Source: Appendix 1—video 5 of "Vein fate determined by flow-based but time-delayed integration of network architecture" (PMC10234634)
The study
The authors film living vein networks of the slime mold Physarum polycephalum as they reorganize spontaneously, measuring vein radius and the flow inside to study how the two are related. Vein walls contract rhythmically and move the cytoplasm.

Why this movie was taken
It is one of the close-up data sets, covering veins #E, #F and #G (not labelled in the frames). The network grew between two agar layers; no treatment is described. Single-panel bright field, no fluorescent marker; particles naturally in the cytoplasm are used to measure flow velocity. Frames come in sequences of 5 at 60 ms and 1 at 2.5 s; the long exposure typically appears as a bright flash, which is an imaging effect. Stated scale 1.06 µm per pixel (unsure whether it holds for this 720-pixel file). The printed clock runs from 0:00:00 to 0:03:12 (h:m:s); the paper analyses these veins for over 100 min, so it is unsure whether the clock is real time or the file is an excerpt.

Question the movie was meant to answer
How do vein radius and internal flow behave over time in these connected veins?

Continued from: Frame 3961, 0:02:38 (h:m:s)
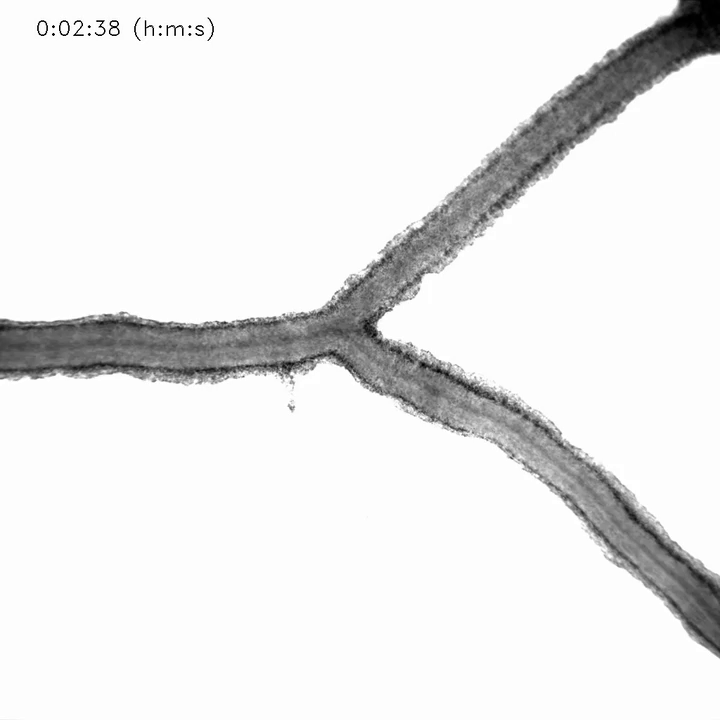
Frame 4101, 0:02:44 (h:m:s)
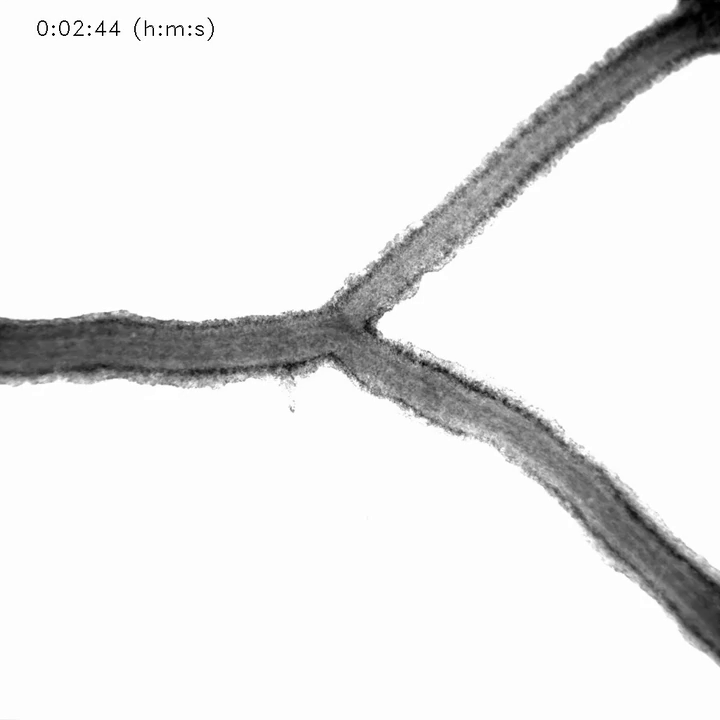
Shuttle flow reverses, and a single vacuole records it. The clear body runs down the curved branch, crosses the junction and travels outward along the shared vein, slowing as it goes. It turns round near the far end at about 0:02:41, then speeds back toward the fork. Its steps shorten to almost nothing and lengthen again, so the outflow ends and inflow begins without a jump.

The veins' contents change out of phase across this reversal. The straight branch starts by darkening, then pales under a thick lobed fringe. The shared vein darkens steadily, and the curved branch first pales, then darkens once flow has turned, its middle stretch last. Such opposed changes in joined lumens are not a lighting shift. Endoplasm arriving through the shared vein probably helps fill the curved branch, though its far end could also supply fluid. The outer margins of all three veins swell around the reversal, so the opposition lies in what the lumens hold, not in the timing of whole-vein swelling.

The straight branch's lumen is slightly narrower again, strengthening the case for slow shrinkage there. The spur fades further.

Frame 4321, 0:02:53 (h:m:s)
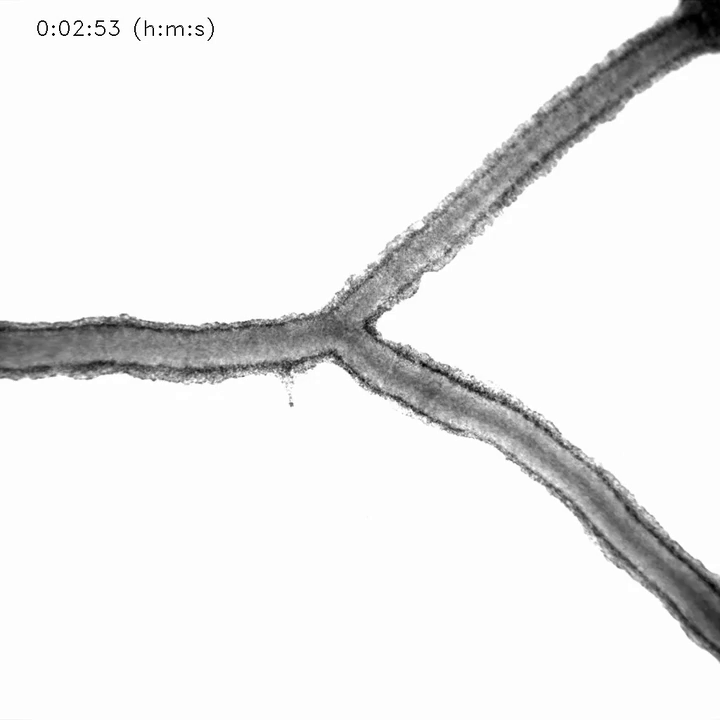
The curved branch and the shared vein finish filling and then empty together, with wall contraction probably driving endoplasm out. Inflow in the shared vein slows through most of the interval and turns to outflow near 0:02:51. In the curved branch granules move away from the junction and then back toward it slightly earlier, near 0:02:48. Both lumens stay dark until about the turnaround, then pale quickly as their inner wall lines sharpen and move slightly closer.

The straight branch darkens and then pales again, ending about where it began. Its lumen stays the narrowest it has been since its opening, even while its contents darken, under a thick lobed fringe. Its narrowing has thus outlasted its neighbours' filling, strengthening the case for slow shrinkage with endoplasm held as gel.

A dark axial band now runs inside the curved branch, flanked by paler layers, as its endoplasm moves toward the fork. Merging at this fork's apex therefore cannot be the only source of such bands. A granule-rich core, a merger out of view or the tube's greater depth at its axis could contribute.

The spur is again better defined, so its fading was not resorption.

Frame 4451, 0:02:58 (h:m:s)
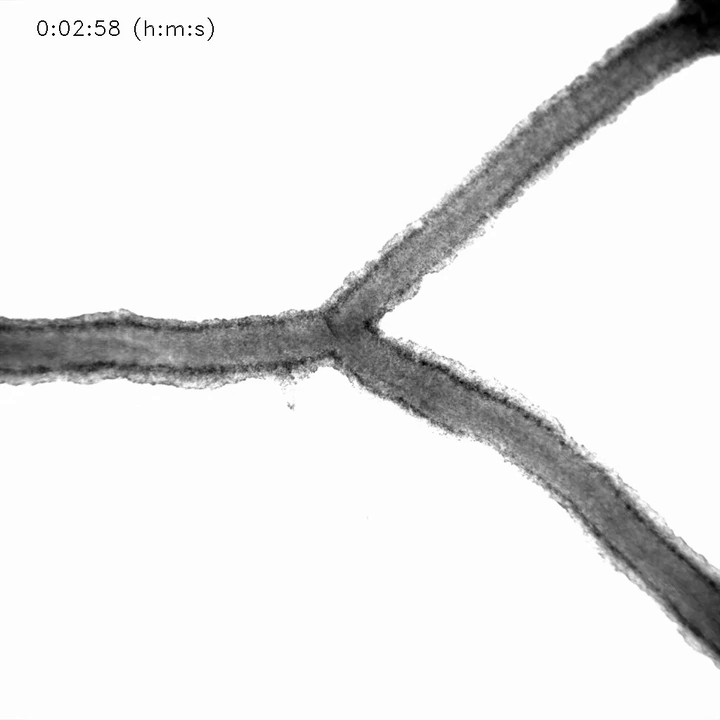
The veins finish emptying, flow reverses, and they refill. All three pale first, and the dark axial band again runs from the fork's apex into the shared vein. A large clear body, probably a vacuole, then moves up the curved branch from its far end toward the junction, stalls in the middle stretch at about 0:02:55, and travels back to the far end with lengthening steps. Endoplasm in this branch thus turns from draining toward the fork to flowing away from it.

The refilling follows that turn. The straight branch and shared vein darken while the curved branch's middle is still pale. The curved branch then darkens near the junction, with its middle following. This order and the vacuole's path suggest relaxing walls drawing endoplasm in through the junction. Lighting may contribute to the final darkness.

The outer margins swell through the turnaround. The straight branch ends with a slightly wider lumen, so the slow shrinkage I favoured there is at least partly reversible. The spur is again reduced to scattered granules.

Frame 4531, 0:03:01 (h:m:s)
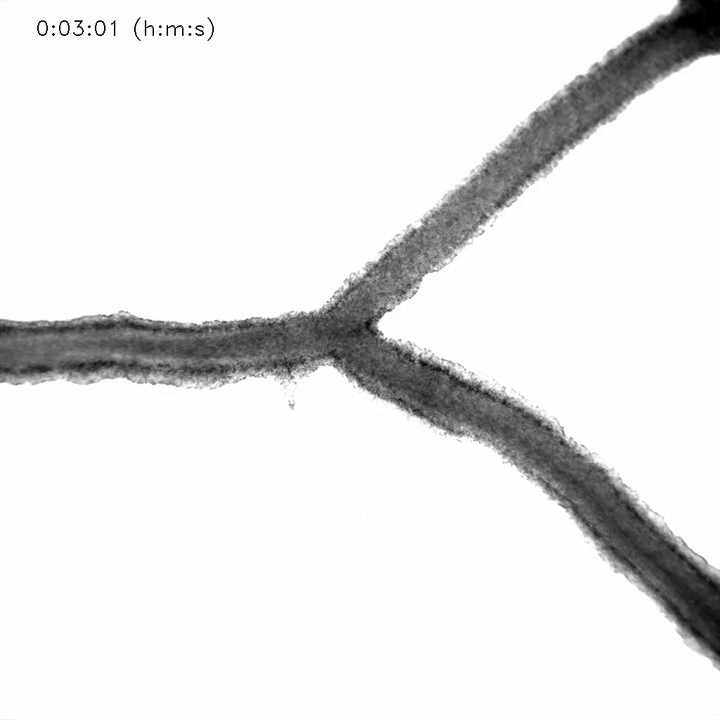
The curved branch keeps filling without clear widening, so its tube has gained depth or granule density. Its lumen is darkest at the far end, with a second dark stretch beside the junction, and the pale middle stretch fills last. Its endoplasm had just been flowing away from the junction, so supply through the junction is likely at first, but the dark far end could also mark fluid returning from beyond view. By about 0:03:01 its granules have turned back toward the fork.

The shared vein reverses its flow. A pale core, probably granule-poor endoplasm, extends closer to the junction while granules creep inward. Near 0:02:59 their motion passes through zero and turns outward. Darker endoplasm then occupies the junction and the adjoining stretch, pushing the pale core farther away. This inflow was brief.

The straight branch darkens last, staying palest near the junction, so it fills out of step with the curved branch; lighting alone would not give this order. The shared vein's wall lines draw slightly together away from the junction, perhaps beginning contraction. The spur persists as a thin thread of granules.

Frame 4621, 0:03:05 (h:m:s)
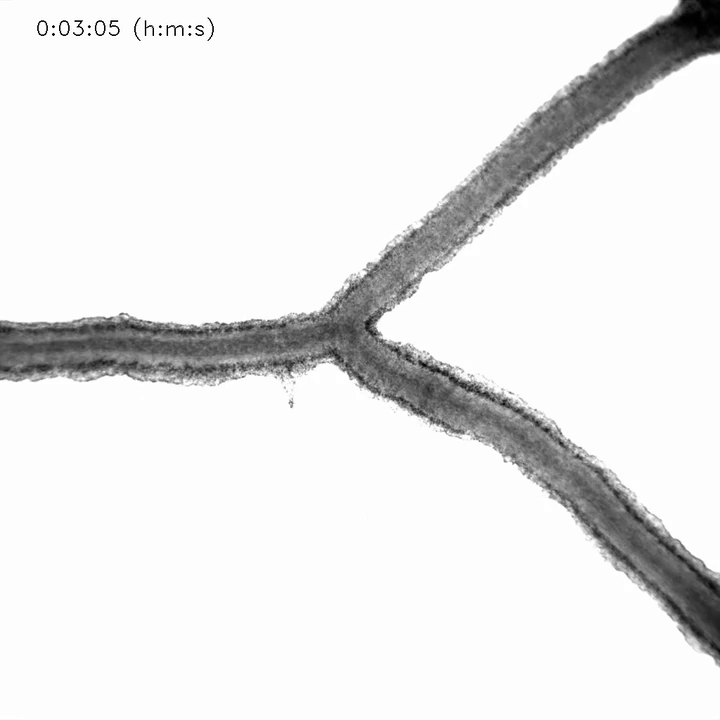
The curved branch switches from filling to emptying, probably because its wall contracts. After the long-exposure flash its lumen pales steadily, first at the far end and most strongly in the middle stretch and far end. Its inner wall lines sharpen and move slightly closer, leaving a more distinct gel fringe outside. The straight branch changes much less and stays palest near the junction, so lighting alone is unlikely.

The shared vein's pale core gives way to a dark axial band with paler layers on both sides, extending from near the junction to its far stretch. Granule-rich endoplasm has probably advanced out of the fork along the fast-moving centre, as expected if the curved branch is expelling fluid. This continues the outflow that began near 0:02:59, although redistribution across the tube could look similar. The shared vein also narrows slightly near the junction, so it may be contracting too and passing fluid outward.

The curved branch's far end stays its darkest part even while it empties, so darkness there marks a deeper or denser stretch more than a direction of supply.

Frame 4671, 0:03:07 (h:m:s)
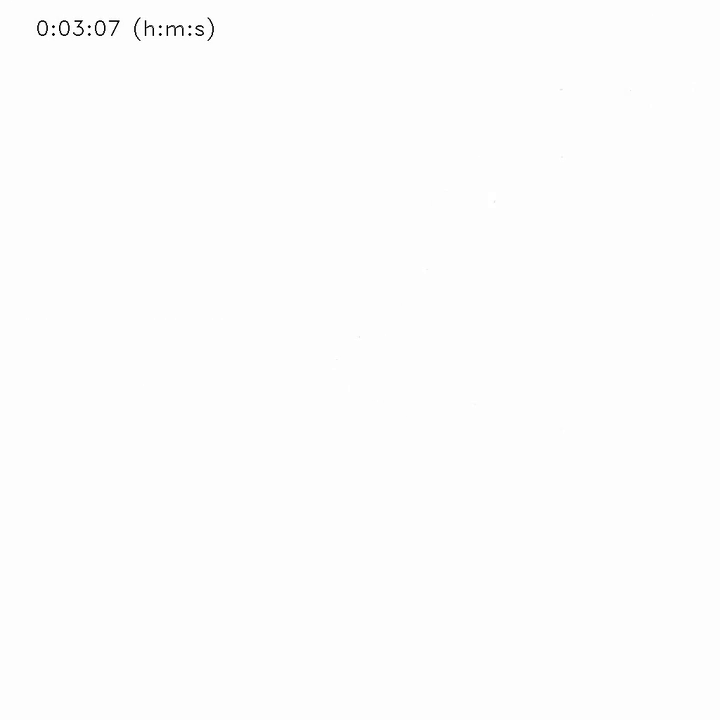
All three veins are now emptying together, with the straight branch following the curved branch by a short delay, and endoplasm in the straight branch probably speeds up as the wall contracts. Granules that were resolved there at first give way to lengthwise streaks, as expected when particles travel far enough to smear within one exposure. The straight and curved branches pale by similar amounts and the shared vein near the junction pales most, so fluid is probably leaving both branches and the shared vein itself through its far end. A shared lighting change could contribute.

In the shared vein, the dark axial band first sharpens, then its stretch near the junction turns paler and more uniform while the far end stays darker. Granule-poor endoplasm from the emptying branches may be following the denser core outward, but contraction or mixing could look similar. Because the band weakens just as the straight branch's streaks strengthen, it is a poorer marker of fast flow than of outflow in general.

The blank ending is the long exposure, not loss of the network, so the veins' state in that frame is hidden.

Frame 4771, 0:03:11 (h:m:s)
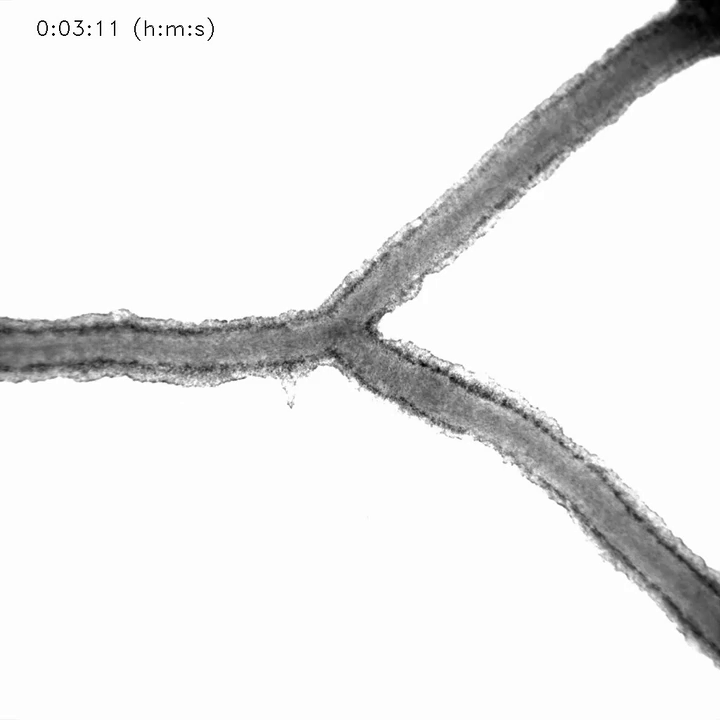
The network completes its emptying phase and refills, with flow probably slowing between the two, as expected around a shuttle-flow turnaround. All three lumens keep paling to about 0:03:09 and then darken as their outer margins swell. The straight branch starts streaked lengthwise, its streaks give way to separate granules, and finally its lumen darkens with a denser axial core toward the far end. Fluid is probably being drawn in as walls relax, but no particle could be followed through this turnaround, so its route is unknown. Lighting may contribute to the late darkening.

The curved branch's middle stretch still lags, while a dark patch near the junction persists throughout, suggesting a deeper or slow-moving pocket. Slow changes in calibre also continue: the straight branch's lumen has widened again from its earlier narrowing, and the shared vein is now about a fifth narrower than when its axial band first appeared.

All three veins end open, confirming that the blank was exposure. Across the movie, a shared rhythm of swelling and flow reversal overlies slower, partly reversible changes in calibre and gel layer. Whether flow drives those changes or follows them cannot be settled without velocities over time. The spur persists as a sparse remnant.

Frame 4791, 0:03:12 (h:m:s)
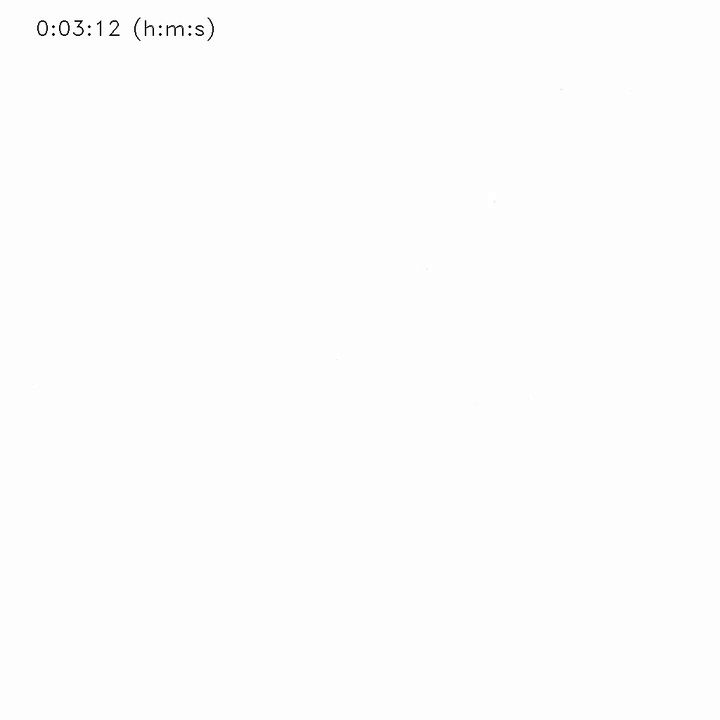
The network's state cannot be read here, so the last evidence remains three open veins refilling with endoplasm. Lumen, wall gel and spur all disappear at once, most likely because the long exposure saturates the image. An abrupt loss of the veins is implausible: retraction or death of a gel-walled vein should proceed gradually and leave wall material or spilled cytoplasm behind. All three veins also reappeared intact after every earlier blank.

The movie therefore ends without showing how far the refilling went or whether the shared vein's slow narrowing continued. What it supports is shuttle flow that reverses repeatedly as the veins swell and shrink in rhythm, with lumen contents partly out of phase between branches, over slower and partly reversible changes in calibre and wall gel. Flow-induced shear may contribute to those slower changes, but testing that would need velocities and radii measured continuously over many more contraction cycles.

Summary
The three veins are tubes of one giant cell, gel walls around fluid endoplasm, joined at an open junction. In *Physarum* generally, actomyosin contraction in the walls drives shuttle flow. Here the outer margins of all three veins swell and shrink largely in step, about every 18 clock seconds early on and 14 later. The clock probably shows playback time; if the stated exposure sequence holds, these are roughly two to three minutes and the movie covers about half an hour. Flow reverses with this rhythm. Single vacuoles run out of the fork through the shared vein, stop and come back (0:02:26, 0:02:41), and one turns round inside the curved branch (0:02:55). Slower changes lie beneath. From 0:00:48 to 0:01:33 the straight branch, then the shared vein, widened their lumens as stationary gel over the stream cleared, while the curved branch narrowed, most after 0:01:24. The curved branch recovered between 0:01:52 and 0:02:16 and stayed wide. The straight branch narrowed modestly to 0:02:53 and then widened again, while the shared vein narrowed from 0:02:25 to the end. All three were open when last visible at 0:03:11; the blank at 0:03:12 is the long exposure.

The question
The movie answers this partly. Radius behaves on two scales: a shared contraction rhythm over slower, reversible changes that differ between connected veins. The frames at 0:00:00, 0:01:33 and 0:02:25 show the slower part best: two lumens wide while the curved branch is narrow, then the curved branch recovered. Flow is oscillatory. Inflow from the shared vein ran into the straight branch at 0:01:41–0:01:47 and 0:02:01–0:02:04, with no vacuole seen entering the narrow curved branch. After its recovery, vacuoles passed through the curved branch too (0:02:20, 0:02:27, 0:02:39). This fits more flow in wider veins. Speeds could be followed only at turnarounds and for a few vacuoles, so whether flow changes precede radius changes remains open here. A commentary on this study reports that vein radius follows local shear rate with a delay [PMC10212557]; this movie alone does not show it.

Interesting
1. Widening lumens lost their stationary granular texture: the straight branch and shared vein first (from 0:00:48), the curved branch during its recovery (from about 0:01:52). Wall gel may liquefy into endoplasm, so the channel can open without matching change in total vein width. Fairly sure of the pattern; focus may contribute. Measure inner and outer radii separately, with labelled actin and optical sectioning.

2. Vacuoles change branch between half-cycles: one left the straight branch and was returned into the curved one (0:02:25–0:02:27). Reversing flow at a junction may therefore mix the contents of sister veins. Sure of this case, unsure how common it is. Inject tracer beads into one branch and count where they return.

3. Dark axial bands flanked by paler layers came and went in the shared vein during outflow (0:02:25, 0:02:38, 0:03:05) and vanished when flow turned inward (0:02:27). The outer margins of the wide veins also often swelled while their lumens paled (0:01:37, 0:02:11), so lumen darkness is not a simple gauge of vein volume. Granules may concentrate in a core, or streams may run side by side with little mixing. Sure of the pattern, unsure of the cause. Map velocity and granule density across the tube, with depth by optical sectioning.

